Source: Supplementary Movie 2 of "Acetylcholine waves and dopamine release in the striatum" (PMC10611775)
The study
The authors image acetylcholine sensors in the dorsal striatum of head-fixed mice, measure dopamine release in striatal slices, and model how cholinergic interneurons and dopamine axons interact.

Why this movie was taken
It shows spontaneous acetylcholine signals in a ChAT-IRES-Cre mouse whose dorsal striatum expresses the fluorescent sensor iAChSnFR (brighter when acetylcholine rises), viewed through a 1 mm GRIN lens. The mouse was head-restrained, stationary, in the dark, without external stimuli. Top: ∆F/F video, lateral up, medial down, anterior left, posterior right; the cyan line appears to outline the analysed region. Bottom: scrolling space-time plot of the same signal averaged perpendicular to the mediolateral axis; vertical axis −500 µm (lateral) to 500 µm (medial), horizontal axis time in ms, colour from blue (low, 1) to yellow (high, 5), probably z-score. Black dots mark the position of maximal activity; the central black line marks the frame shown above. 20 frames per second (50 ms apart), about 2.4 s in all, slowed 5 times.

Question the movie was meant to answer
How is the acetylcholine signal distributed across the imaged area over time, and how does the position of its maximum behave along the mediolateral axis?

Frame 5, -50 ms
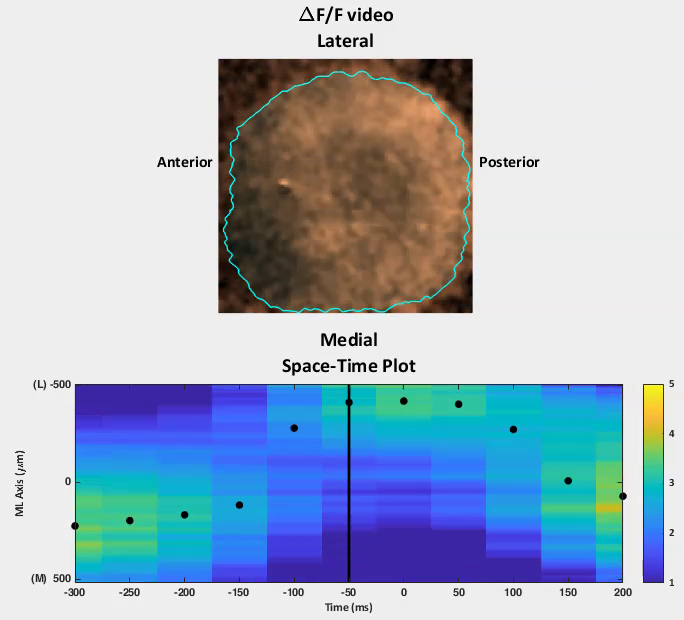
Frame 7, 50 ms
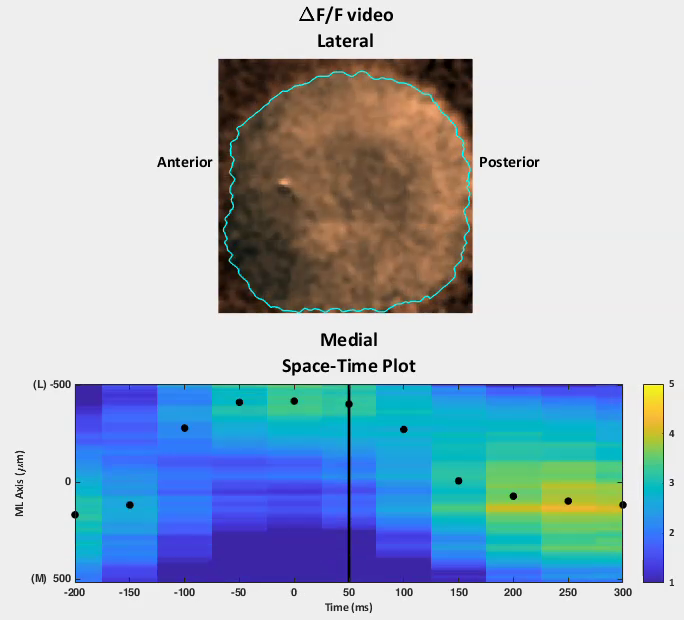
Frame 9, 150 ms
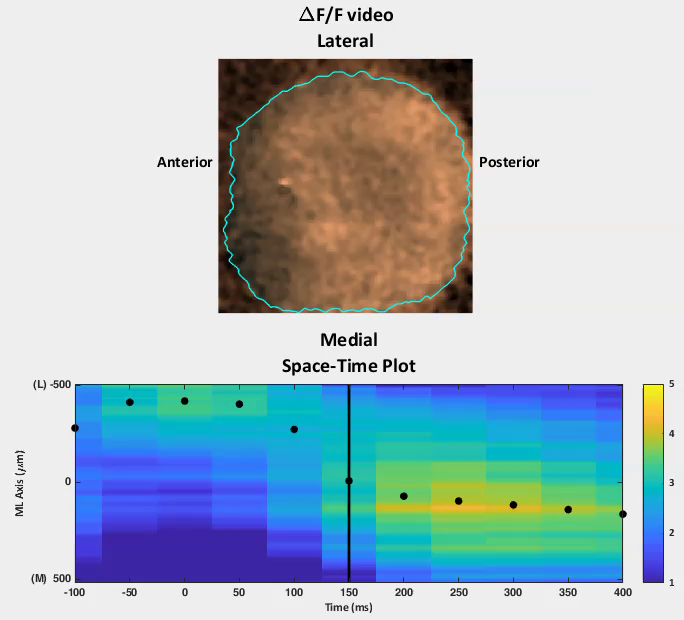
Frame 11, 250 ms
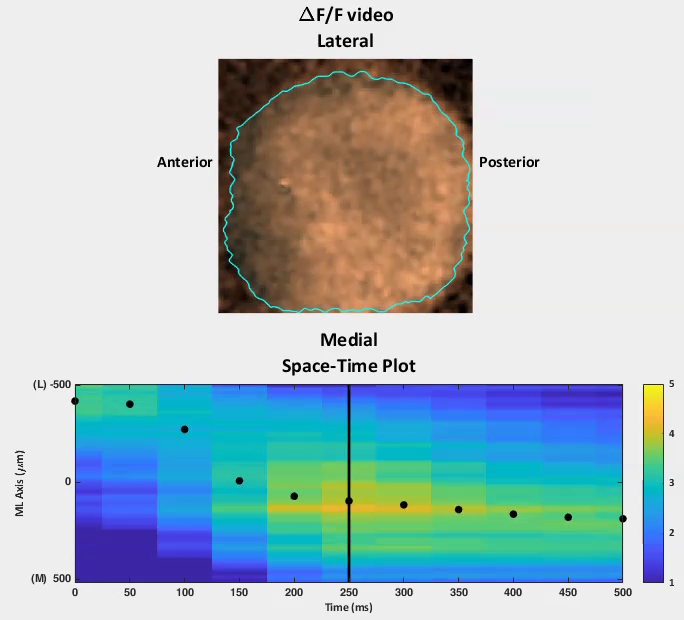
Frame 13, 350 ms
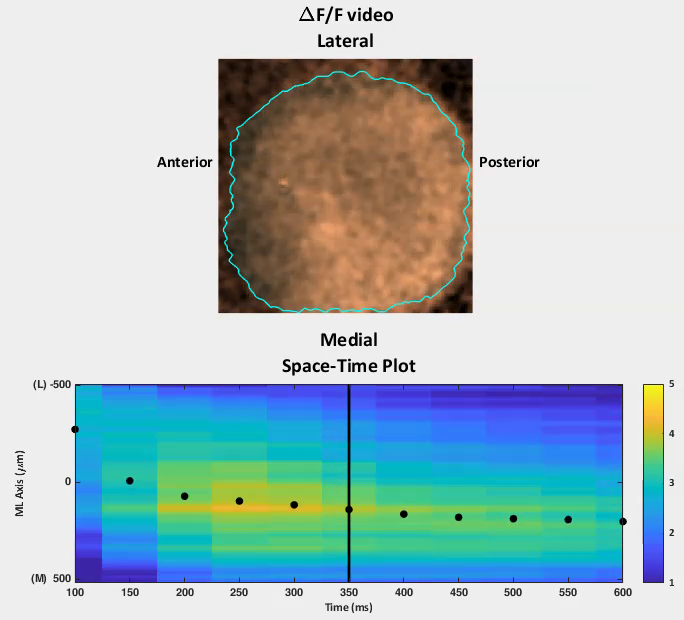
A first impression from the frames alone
A small fixed feature sharpens only during lateral episodes, raising the question of tissue movement or focus shift. Seen: a small spot is crisp, with bright and dark sides like relief, at -50 to 50 ms and again at about 1150-1350 ms. It is faint during the medial episodes and quiet spells. It lies near mid-axis, where the averaged signal fell during the first lateral episode, so it does not simply follow local acetylcholine. Established: a small shift or focus change makes a static bright structure look bright on one side and dark on the other in dF/F. Inference: tilt or shift of tissue under the lens could add a fixed lateral-up, medial-down component to both lateral episodes. A cell body or vessel with real local release is the biological alternative. This matters because the lateral excursions carry most of the apparent travel.

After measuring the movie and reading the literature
Image shift may add to acetylcholine "waves"
In one recording of striatal acetylcholine, a single fixed spot turned into a bright/dark pair, as a slightly shifted image would make it, in both of the two episodes when the signal jumped to the lateral side; whether such a shift also adds to the apparent wave is untested.

The movie shows acetylcholine-sensor fluorescence in the striatum of one still, head-fixed mouse. The signal twice leaves the medial side, appears laterally and drifts back. Does a small spot that sharpens at those moments betray image movement?

What cannot be tested comes first. There are no raw frames, no red or null-sensor channel and no behaviour trace. The wider suggestion, that movement adds to the lateral-medial signal, is therefore untested.

What is seen is one spot. It has a bright lateral and a dark medial lobe that stay in place and swell together in 2 of 2 lateral episodes, from about 27-41 to 113 and 106 grey levels. No other place of about 1,340 varied as much. In each episode the change fits a dipole (R2 0.65 and 0.67) better than a blob (0.41 and 0.17), and better than any of 60 other places. In two medial rises the fit was no better than elsewhere. One lobe falls as the other rises and net signal hardly changes. A cell or vessel releasing acetylcholine would not do this; a displaced bright structure would. I put displacement at the spot at 0.8.

Its link to the wave is weaker than its timing suggests. The dipole follows lateral-minus-medial signal (r 0.965), but shifted traces reach 0.89, and in episode 1 the dipole outlasts the gradient. The field-wide tilt that goes with the spot is near planar, as a shifted dome would give, but so is the map of most time-shifted traces. No second clear dipole exists, and fine texture gives no support. Brightness of the whole field falls in episode 1 and rises in episode 2, which a single shift would not easily do.

Cause and effect may run the other way: a real brightness gradient may have pulled the registration. Movie 1, another sensor and window, shows no link between relief and lateral-medial signal, but its tiny estimated shift follows brightness (r 0.58). I put an appreciable contribution to the wave signal at 0.35, for this recording only.

The paper states that movies were motion corrected and that a red label was injected in some mice. I found no residual displacement or red-channel result in the passages, Fig. 1, Supplementary Fig. 1, peer-review search or Reporting Summary page opened. Later striatal work with tdTomato or null sensors found fast acetylcholine signals largely real; movement artefact itself is well known.

The deciding test is to run the same wave analysis on a red channel.

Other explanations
These overlap, so they need not sum to 1.
1. A real lateral-medial acetylcholine difference together with real brain movement (0.35). For: whole-field brightening in episode 2. Against: no behaviour trace; the paper says mice were stationary.
2. Registration pulled by a real brightness gradient (0.3), so the signal causes the dipole. For: the time courses are close, and in Movie 1 estimated shift follows brightness (r 0.58), as this would predict. Against: in episode 1 the dipole outlasts the gradient. The MIN1PIPE paper was not found, so its behaviour is untested.
3. Focus change or tilt (0.1). A pure focus change should be centre-surround, but the fit is a dipole. Tilt is not excluded.
4. Local release at a cell or vessel (0.05). Net spot change is small and one lobe falls as the other rises. The blob fit is not negligible in lateral 1 (0.41).
5. Vessel dilation (<0.05). The ~150-200 ms rise is fast for this (established knowledge); not tested.
6. Compression or display scaling (<0.05). Same place in 2 of 2 episodes, far outside other places.

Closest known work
Nearest: PMC12119086 (passages opened), GFP imaging in cortex. Same: movement and vessel-driven tissue deformation as non-signal sources. Different: cortex, GFP, no mediolateral dipole or wave. It finds detectable movement only at locomotion onset, and comparably small, which speaks against large shifts in a still mouse.
PMC10611775 (source, opened): same movie and wave claim; spot and residual shift not mentioned.
PMC12711930 (passages opened): iAChSnFR through a 1 mm GRIN lens, two-photon; tdTomato lacked the large positive transients, and no clear propagation was seen. Supports real signals; no shift test of waves.
PMC12137636 (passages opened): striatal acetylcholine fibres; null sensor generally lacked rapid peaks and dips. Supports real fast signals.
PMC9518861 (passages opened): two-channel motion correction method.
PMC6338468 (passages opened): GRIN imaging of striatal cholinergic neuropil; names motion as a background source.
Searches found no motion re-examination of these waves. Left as new: only that one spot in this movie shows a shift-like dipole in 2 of 2 lateral episodes.

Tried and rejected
- Tilt map as evidence for a shift: dropped; time-shifted traces give similar planes.
- Single-episode change maps: near-planar in both lateral episodes (R2 0.89, 0.86) and not in medial rises (0.35, 0.21); fits a shift or a real gradient equally.
- Removing D from the bands: most of episode 1 then peaks together at 250 ms, but the two most lateral bands go to 600 and 300 ms; episode 2 keeps a 1250-1400 ms spread. Circular, not used.
- Other dipoles: largest values elsewhere about half the spot's.
- Texture correlation and anisotropy: no support.
- Signal outside the region: lateral rim follows D (0.75) and brightness (0.67); not decisive.
- Movie 1: no link to lateral-minus-medial, but shift follows brightness.
- First script failed on syntax.

